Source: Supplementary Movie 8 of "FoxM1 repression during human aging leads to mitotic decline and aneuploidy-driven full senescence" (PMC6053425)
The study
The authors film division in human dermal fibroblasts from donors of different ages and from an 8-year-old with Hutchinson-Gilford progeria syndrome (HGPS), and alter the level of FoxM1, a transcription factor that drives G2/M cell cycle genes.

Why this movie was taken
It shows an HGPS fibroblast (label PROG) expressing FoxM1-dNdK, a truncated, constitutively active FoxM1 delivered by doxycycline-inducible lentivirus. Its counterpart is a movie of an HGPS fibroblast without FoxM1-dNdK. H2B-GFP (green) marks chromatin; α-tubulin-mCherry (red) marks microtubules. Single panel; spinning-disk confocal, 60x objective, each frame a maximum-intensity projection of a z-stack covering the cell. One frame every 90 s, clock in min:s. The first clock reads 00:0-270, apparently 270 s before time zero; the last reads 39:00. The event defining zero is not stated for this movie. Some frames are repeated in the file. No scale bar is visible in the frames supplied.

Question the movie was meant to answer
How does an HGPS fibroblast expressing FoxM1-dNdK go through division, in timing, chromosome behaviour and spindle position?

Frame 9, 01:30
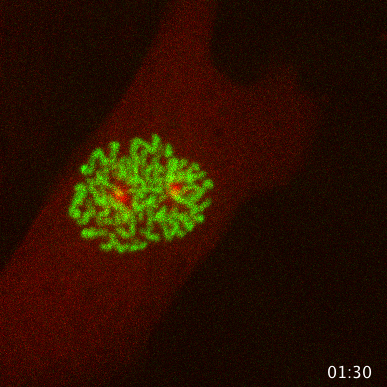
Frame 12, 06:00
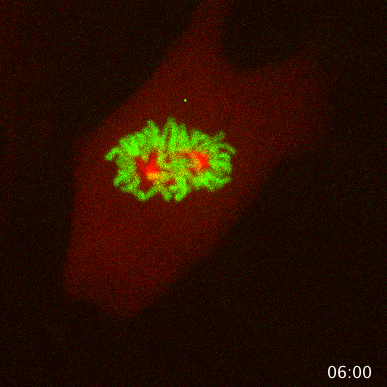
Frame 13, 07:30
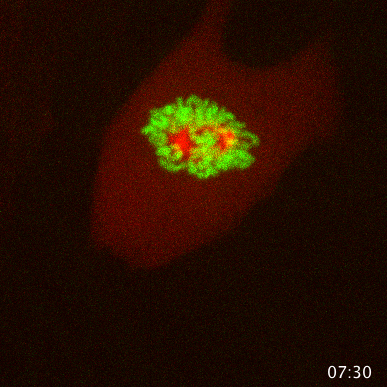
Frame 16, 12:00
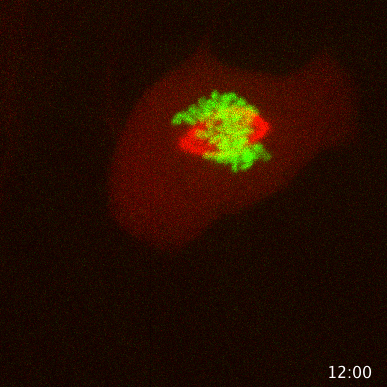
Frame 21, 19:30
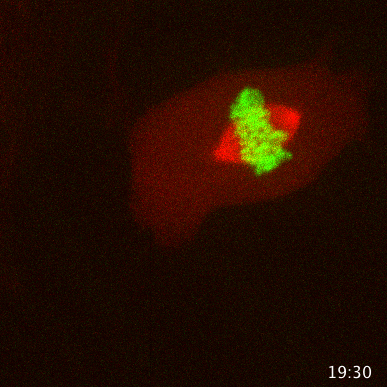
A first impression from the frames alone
The spindle may tip steeply out of the substrate plane in prometaphase and then level itself. Seen: at 06:00 to 09:00 both tubulin poles lie close together inside a rosette of chromosomes with outward-pointing arms. Pole spacing then grows strongly in about two intervals, and by 13:30 to 15:00 the band is edge-on. Inference: this is what a steeply tilted spindle with its rosette viewed obliquely would look like before levelling. The notes mention tilt only as a caveat to elongation. It matters because the summary describes the counterpart without FoxM1-dNdK as holding its chromosomes face-on, so the two cells may pass through the same upright state and differ in escaping it.

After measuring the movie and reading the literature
Early spindle looks short, not clearly upright
In one rescued progeria cell the two spindle poles lie side by side and then move apart over about six minutes, which fits ordinary spindle assembly better than a spindle standing upright, although a flattened image cannot rule out an oblique tilt.

The test that would settle this, the depth of each pole in the original z-stacks, cannot be run: the movie is a maximum projection. What follows concerns one cell.

The observation is partly right. Poles placed by eye are 52-65 px apart at 06:00-09:00 and 94 px at 13:30, when the chromosomes form an edge-on band. Growth takes four intervals, not two, and the poles were closest (41 px) at nuclear envelope breakdown. The amount is method-dependent: 1.8x by eye, 1.4-1.5x by half-maximum edges, nearly none by an automatic threshold.

An upright spindle is unlikely. At 04:30 and 06:00 each pole sits in its own hole with dense chromatin between them. At 06:00 and 07:30 the chromosomes spread 125 and 107 px along the pole axis, more than any tilt of the later plate could give (about 98 px, inference). By 09:00-10:30 that argument no longer excludes tilt. Tubulin width rises with length, but noisily.

The same measures do find a near-vertical spindle. In the neonatal fibroblast the poles are superposed, the chromosomes form a round ring with a dark core, and the figure turns side-on between 12:00 and 16:30. The HGPS empty-vector cell has a similar dark-core, compact-tubulin look at 10:30-24:00, with the caution that much chromatin seems missing from its projection. That makes 2 of 5 other movies. The present cell does not show it.

But the measures are poor at oblique tilt: an elderly cell that the authors label mispositioned scores like an edge-on spindle, and a round chromatin outline also occurs beside a long spindle. The left aster is splayed at 06:00-09:00 and the chromatin is skewed to the pole axis at 10:30-12:00. A moderate tilt is therefore quite possible.

No FoxM1 conclusion follows. A normal neonatal cell leaves the upright state unaided, and there is one cell per condition.

The paper scores spindles unparallel to the surface, prints this cell in Supplementary Fig. 9a and the neonatal sequence in Fig. 2a, and told reviewers that live angles were impractical because a pole was often outside the stack. Rosettes with a short nascent spindle are established in human cells.

Best reading: short spindle assembling, 62%; moderate tilt plus elongation, 25%; steep tilt, 11%; artefact, 2%. Low interest.

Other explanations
A. Steep tilt then levelling (the claim), about 11%. For: constant true length would need about 56 degrees (inference from 52/94); levelling really occurs in the neonatal cell. Against: two voids, chromatin too long at 06:00-07:30, poles close at NEB. Near-vertical is disfavoured; steep oblique is not excluded.
B. Moderate tilt plus real elongation, about 25%. For: splayed left aster, oblique S-shaped chromatin at 10:30-12:00, insensitivity of my measures to oblique tilt. Against: nothing requires it.
C. File or display artefact, about 2%. Against: distinct exposures, few saturated pixels.
D. 'Both HGPS cells pass the same upright state and FoxM1-dNdK lets one escape': not supported. The empty-vector cell shows an upright signature at 10:30-24:00 (core/ring 0.35-0.69, tubulin ratio 0.84-0.90, 4 of 4 sampled frames), but this cell never does; and the neonatal cell leaves that state without FoxM1-dNdK. One cell per condition cannot test it. Caution: in those empty-vector frames projected chromatin area is 2089-2686 px against 6015 px at 01:30, so part of the chromatin may be outside the stack.

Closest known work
Nearest opened: PMC5832872 (passages). Same: chromosome rosette with a short nascent spindle in human prometaphase, formed when the pole axis lies outside the chromosome mass. Differs: other cells, no FoxM1 or HGPS. Left as new: nothing established; only an untested possible tilt in one HGPS cell.
PMC6053425 (source, opened): Fig. 2a and Movie 1 show upright-then-level in a normal neonatal cell; not discussed in the passages read.
PMC10791920 (passages): RPE-1 centrosomes are placed on the shortest nuclear axis before envelope permeabilisation; that this axis may be vertical in a flat nucleus is my inference. PMC8014196 (passages) cites the same. PMC7521851: attempted, not in the open collection.
Not opened, abstract only: PMC4958339 (spindle angles vary widely in prometaphase and metaphase, fly wing disc), PMC4323648 and PMC4786777 (ILK and integrin beta1 in spindle orientation).

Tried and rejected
Automatic peaks and thresholded length: unreliable once the spindle fills in and when left astral fibres pass threshold; they do not reproduce the 1.8x growth. Pole brightness as a depth cue: a maximum projection removes defocus. Core/ring ratio at the tubulin centroid: misses paired voids here and fails on the late face-on frames of Movie 4. Chromatin roundness: not specific (Movie 5). Absolute um: no scale bar in the movie.

